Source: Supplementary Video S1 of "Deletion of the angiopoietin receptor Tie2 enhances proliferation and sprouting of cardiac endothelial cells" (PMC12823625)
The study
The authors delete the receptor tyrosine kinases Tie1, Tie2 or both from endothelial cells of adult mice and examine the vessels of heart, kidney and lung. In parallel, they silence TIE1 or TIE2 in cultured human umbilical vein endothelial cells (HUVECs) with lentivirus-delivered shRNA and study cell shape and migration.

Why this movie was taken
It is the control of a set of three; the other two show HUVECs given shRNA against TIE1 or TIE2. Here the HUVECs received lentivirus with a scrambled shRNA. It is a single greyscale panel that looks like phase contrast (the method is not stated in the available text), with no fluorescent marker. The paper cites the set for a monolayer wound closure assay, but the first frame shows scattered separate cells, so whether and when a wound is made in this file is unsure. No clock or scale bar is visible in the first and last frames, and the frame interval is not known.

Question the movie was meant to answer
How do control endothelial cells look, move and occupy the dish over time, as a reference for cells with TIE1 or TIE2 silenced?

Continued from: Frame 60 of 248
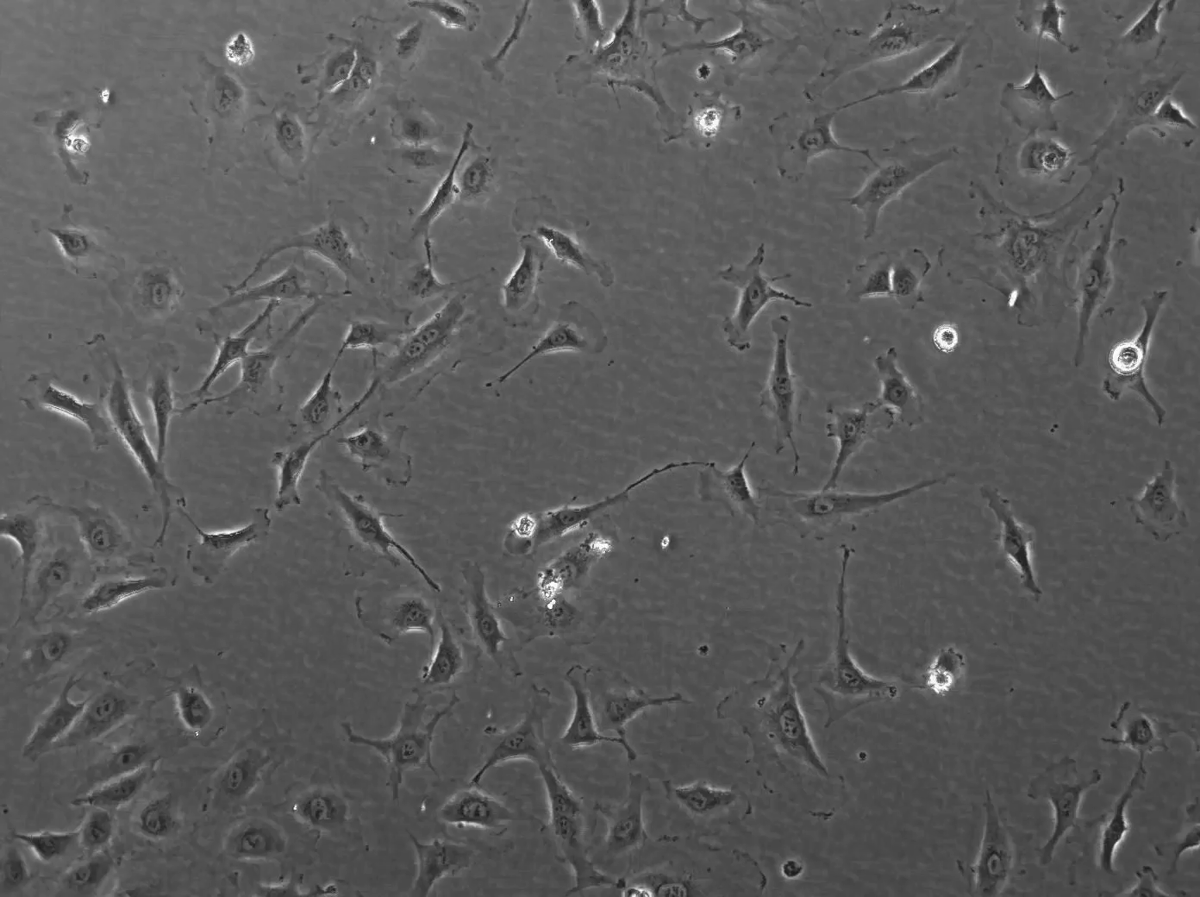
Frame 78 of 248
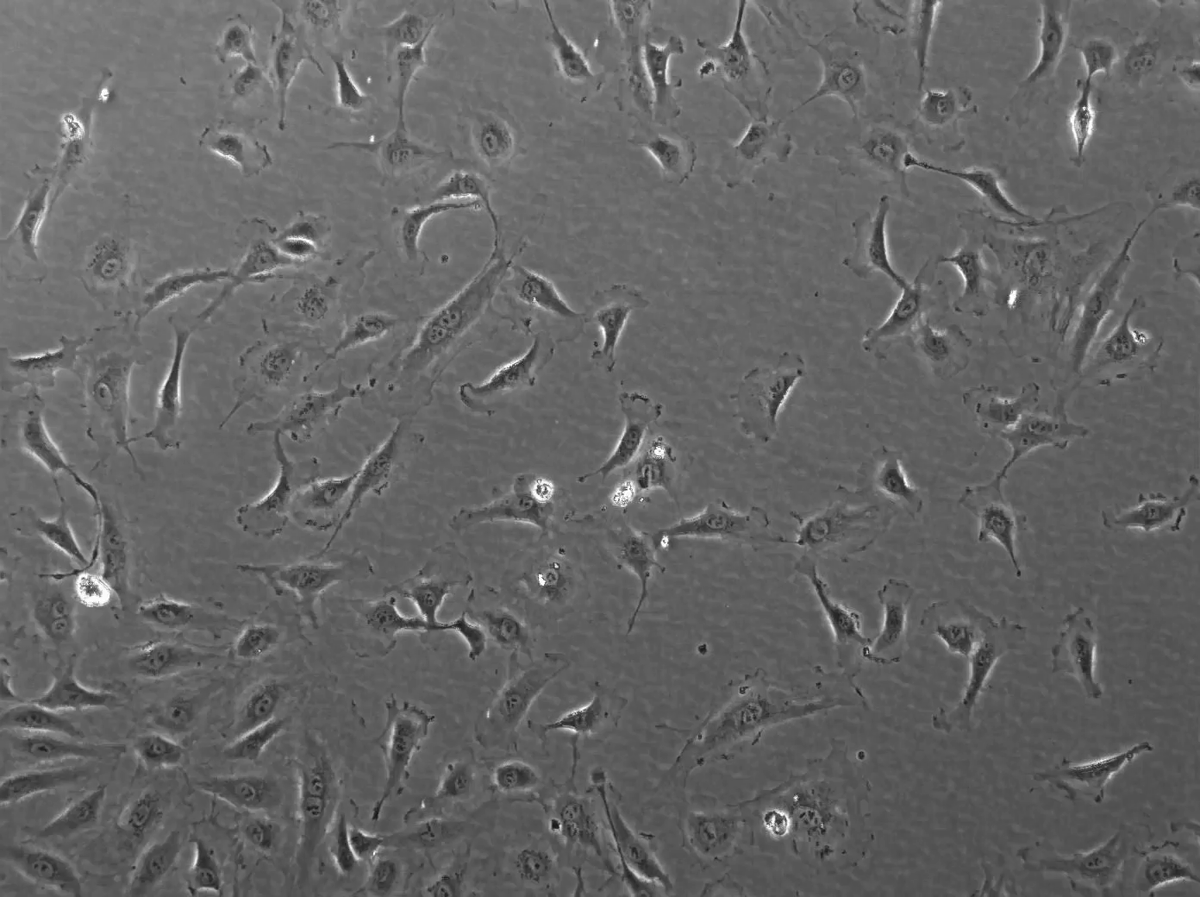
The control HUVECs go through a burst of division, while one patch starts to behave more collectively. Near the upper left, upper right and lower right, a cell rounds, becomes a doublet about two images later and flattens as two daughters in the next one or two. The small round cell right of centre also splits. The two doubtful cells, near the top and at lower right, each give way to a pair of flat cells lying side by side, so both were dividing. A bright round cell at the left edge, still touched by neighbours' processes, is probably entering mitosis.

Near the upper left, a cell that has been bright and covered in blebs for about eight images compacts and then spreads beside two new daughters. Prolonged blebbing therefore does not mark death in these cells; contraction without firm adhesion can last for hours, if the guessed interval is right, and still reverse.

In the lower-left patch, daughters settle among neighbours, and many cells lie closely packed and roughly parallel. Crowding plus adhesion could restrain protrusion there and stabilise contacts, although junctions are unmarked. This qualifies my view that contacts rarely mature: density may matter.

Elsewhere cells remain solitary and exploratory. The central spindle loses its long process, while spindles and broad, fan-shaped cells keep exchanging partners across bare substrate.

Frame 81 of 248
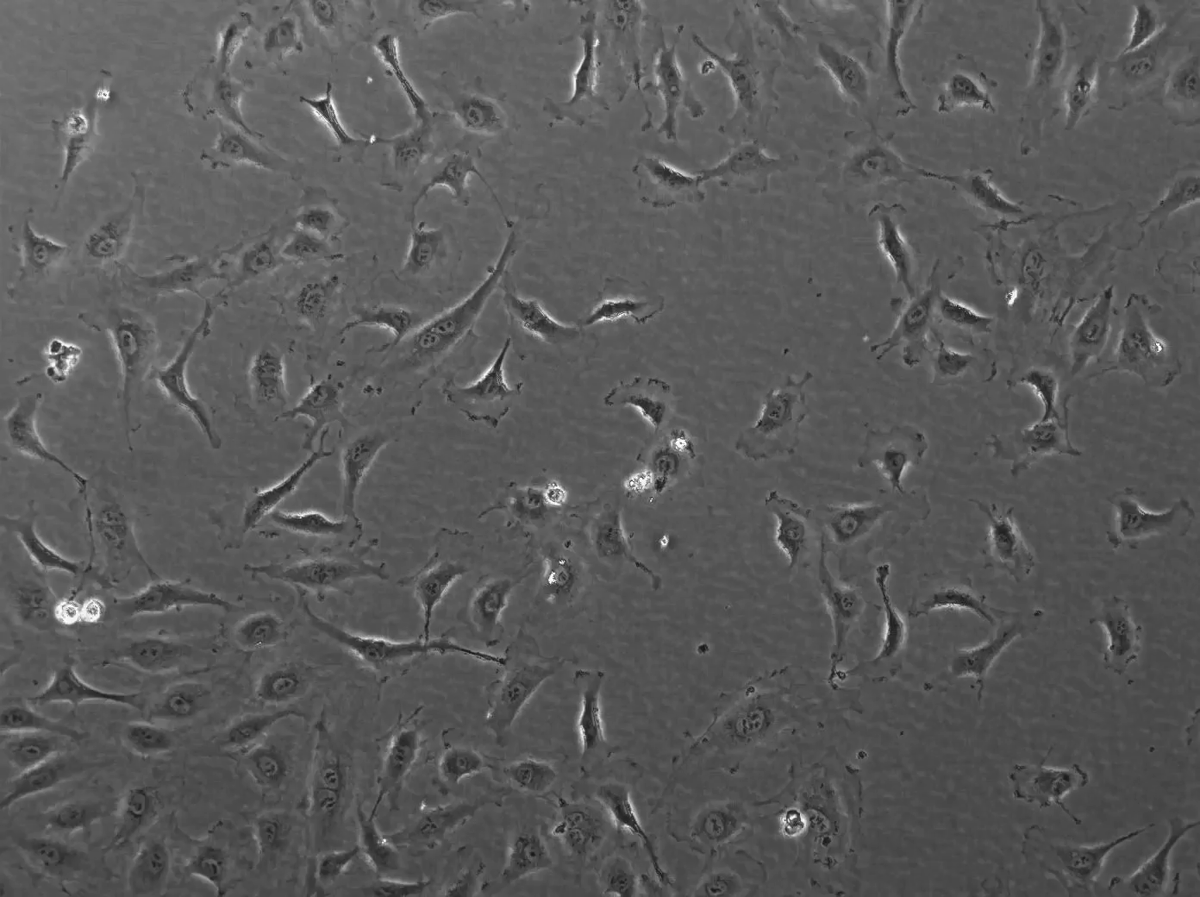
Violent blebbing and division now occur close together among the control HUVECs. At the left edge, a flattened cell draws in to a ragged body and, one image later, is a bright cluster of lobes. ROCK-driven actomyosin contraction probably tears the cortex from the membrane. Apoptosis would look like this, but another blebbing cell has recently respread, so recovery is just as likely; mitotic rounding would give a smooth sphere. Just below, the bright round cell splits into two equal spheres, confirming the mitosis I suspected, while neighbours' thin processes still reach it. The upper-left pair from the earlier division has flattened.

In the sparse areas, contacts keep turning over: the star-shaped group beside the dense patch opens into a long spindle and separate neighbours, while three cells left of centre regroup tip to tip. The lower-left patch stays packed and roughly aligned, supporting the idea that density restrains rearrangement. Only two real image steps separate the start and end of this interval, so these rearrangements are rapid compared with the slow filling of the dish.

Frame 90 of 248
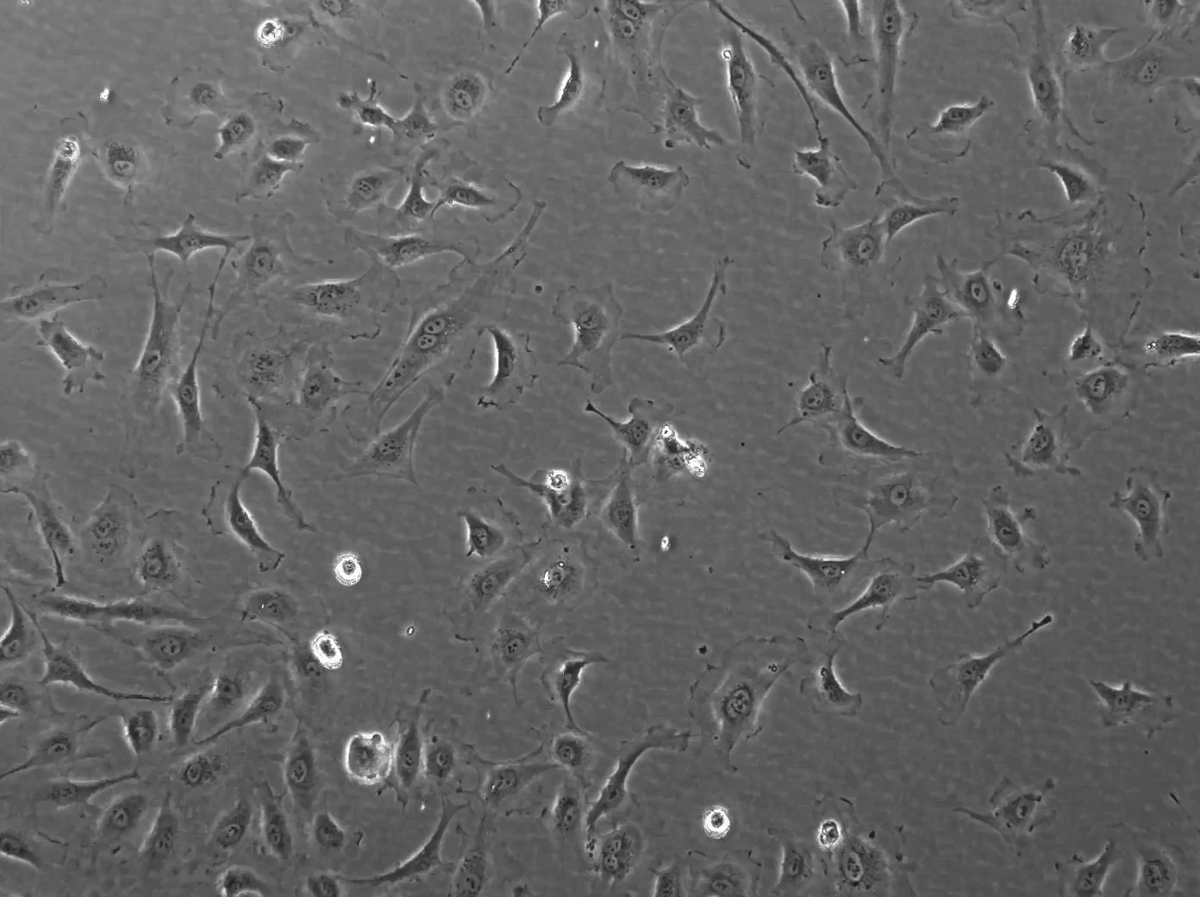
The control HUVECs show a new round of cell rounding, and the lobed body at the left edge survives: it lengthens, flattens into one small ruffled cell, briefly draws in brightly again and then respreads. Its blebbing was not a commitment to death; probably its adhesions are too weak to hold against repeated cortical contraction. The equal spheres below it also respread, as daughters would.

Beside the dense patch, a long spindle withdraws its process, becomes compact and rounds up, as expected if mitosis dismantles adhesions and stiffens the cortex. A spindle above it probably does the same. The largest bright cell, granular and edged with a few blebs, stands where a broad flat cell with two nuclei lay one image earlier, so it is that binucleate cell rounding in place, probably for mitosis, and not a floating arrival.

The retracting spindle's former contact, a tailed neighbour, stays stretched toward it for several frames, then pulls its tail in within one step. This suggests slow loading followed by sudden release of the rear adhesions. The dense patch stays roughly aligned, but open substrate persists elsewhere.

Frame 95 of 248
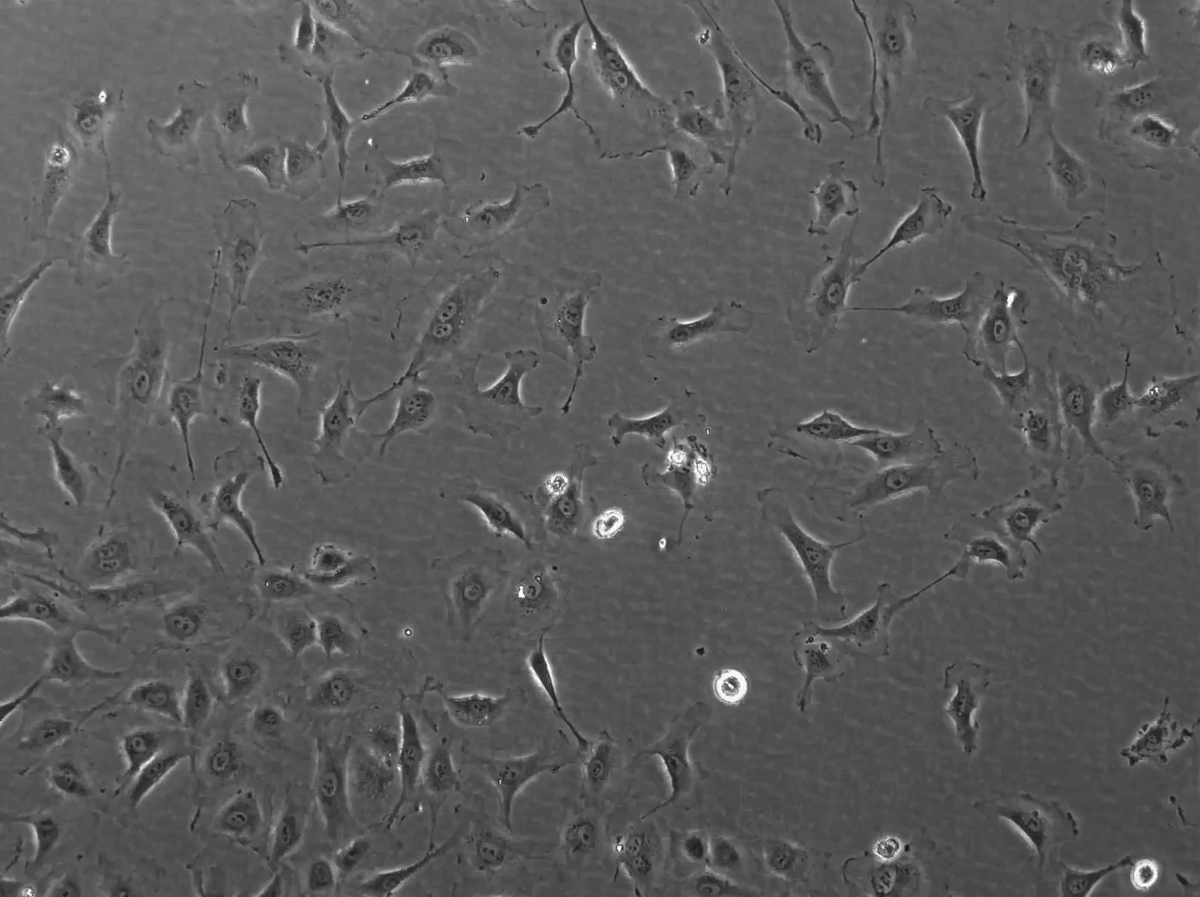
Several of the control HUVECs complete mitosis at the edge of the dense patch, which settles most of the round cells I left open. One round cell there splits into a doublet and its daughters flatten side by side. The large granular cell, binucleate while it was flat, becomes two lobes of clearly different size and then flattens, so a cell with two nuclei can still divide. The unequal lobes suggest an irregular spindle or an off-centre cleavage. A third round cell near the lower edge also gives two small cells. A further round cell beside the patch flattens, but I cannot tell whether as one cell or two.

New rounding follows in the open area. The broad, isolated cell shrinks to a smooth sphere within one real step and later shows a dark bar inside, probably a metaphase plate. A spindle near the central bright debris rounds too, briefly keeping a thin process, probably a retraction fibre.

Division thus adds cells without closing the gaps, although three cells on the right now lie flank to flank. Frames 91–92 and 93–94 look identical, so there are only about three real steps here.

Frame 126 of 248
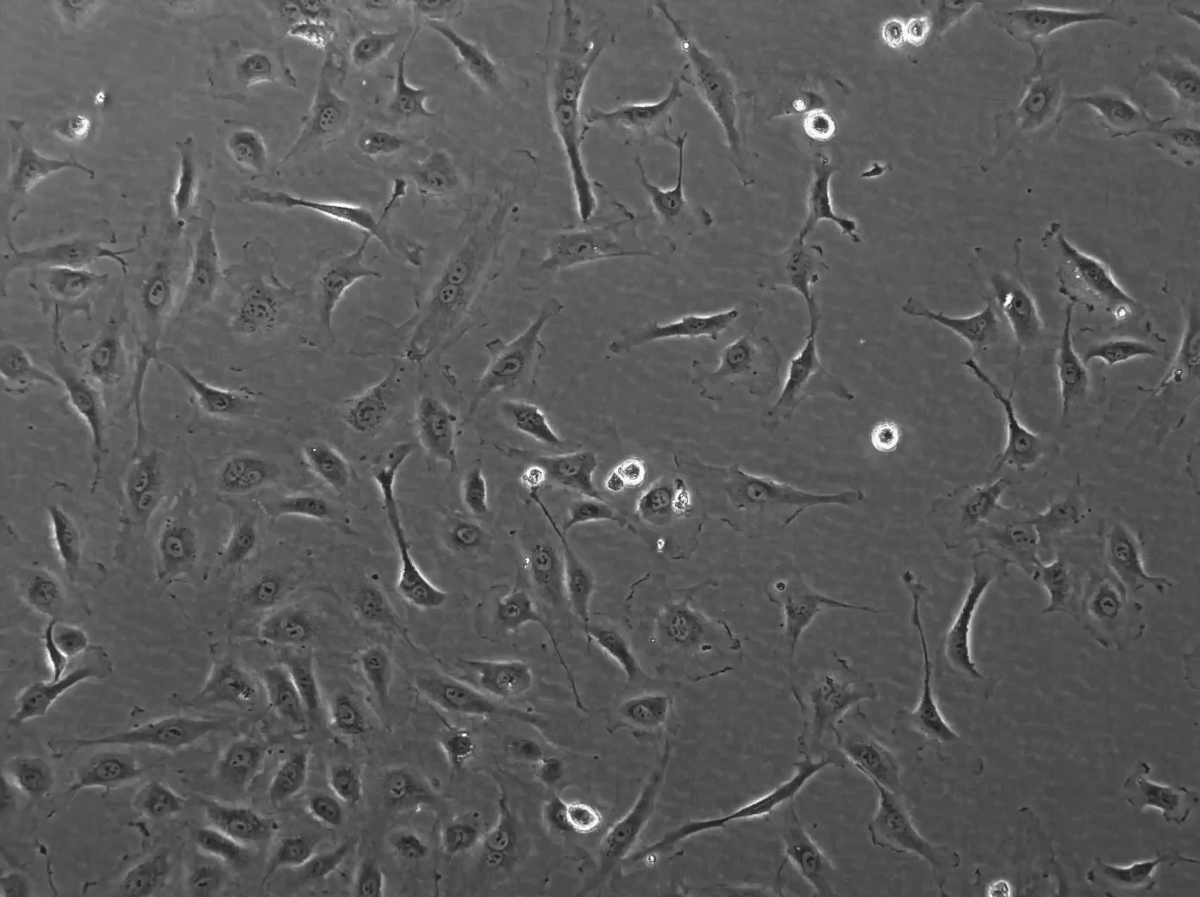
These control HUVECs keep dividing, and the dense patch now spreads toward the centre as a loose population without a sealed sheet. The rounded spindle near the central debris is soon replaced by two small cells that crawl off, confirming mitosis. The sphere with the suspected metaphase plate cleaves into a doublet, and its two daughters become broad, ruffled cells that separate, so that bar was a plate and cytokinesis was complete. On the right, a further sphere splits among loosely touching neighbours and adds to a small cluster. A fresh bright doublet near the top and several new spheres show that the cell cycle remains active.

Growth and crawling together probably push occupancy outward. Contact still does not guarantee cohesion: the three cells lying flank to flank on the right disperse.

The large cell that has carried two nuclei since it first spread in the early cluster is still undivided left of centre. It stretches from a compact shape into a long, thin-edged spindle while smaller neighbours pass. Since the pair of nuclei was there almost from the start, it arose before or at plating, by failed cytokinesis or fusion. A minority of binucleate cells is normal in primary umbilical endothelium (7.5% in untreated bovine cells, PMC6715697).

The bright central bodies shift among crawling cells that touch them, as dead material dragged by neighbours would. Bare substrate remains on the right.

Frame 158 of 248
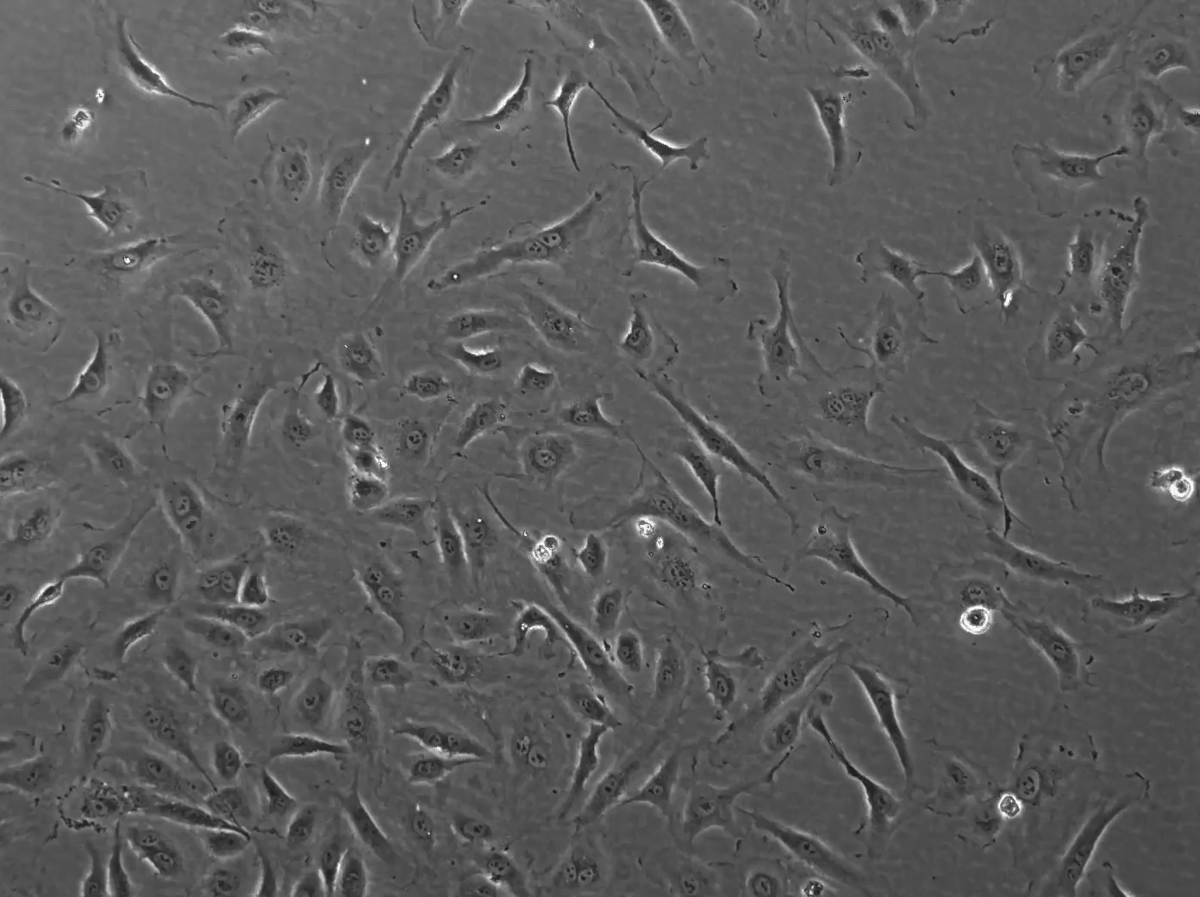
The control HUVECs keep filling the dish by dividing and dispersing, and the dense patch now reaches the centre and lower right. Crowding has not stopped the cell cycle: at the patch's upper edge a bright doublet gives way to flattened cells, and inside it two more rounding sites and then a sphere appear in turn, each later replaced by flat cells, as expected of mitosis. The isolated sphere and the doublet near the top also disappear into the flat population, probably by dividing and respreading.

The patch still behaves loosely. Its cells are shorter and closer than those outside, but their neighbours and local alignment change, and slits of substrate remain. What looks like one dark cell throws out long branched processes, retracts them and moves toward the centre, so density probably slows movement without blocking it. Junctions may still be too immature to lock cells together.

Toward the upper right, spindles and broad ruffled cells still explore open substrate. The central bright bodies never spread, supporting their reading as dead material.

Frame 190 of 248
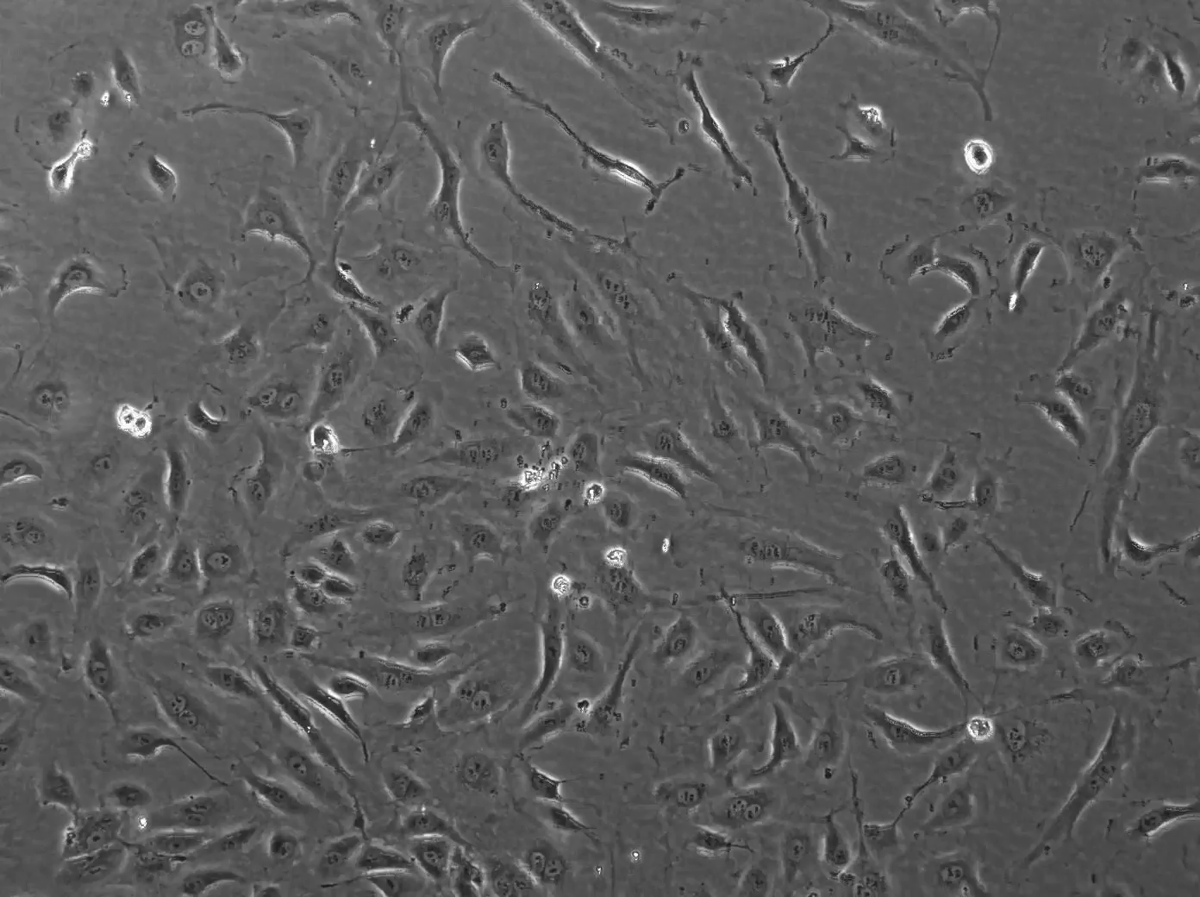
The control HUVECs are still cycling as they fill the open substrate, so higher density has not brought clear contact inhibition of division. At the upper-left margin, two smooth spheres give way to flat cells within a few frames. Later a doublet and another sphere there are each replaced by a pair of small flat cells, as expected of daughters respreading. A fresh doublet stands where no round cell was visible five frames earlier, so rounding and cleavage are quick.

Near the centre, one cell clearly dies. The dark cell with branched processes arches, draws in and within one image step becomes a bright, granular body. It never respreads, and over the following images it crumbles into scattered granules, as apoptosis followed by membrane breakdown would give. Right beside it another cell becomes a doublet and its daughters flatten, so loss and replacement run side by side.

The long binucleate cell moves toward upper centre and swings from one diagonal to the other without dividing, its two nuclei together throughout. A cell with two nuclei can therefore crawl and reorient for a long time without entering mitosis.

Flat cells now occupy most of the centre and lower right, but slits remain and neighbours keep changing. Toward the top, long spindles with thin, beaded processes still cross bare substrate, probably reflecting slow release of rear adhesions.

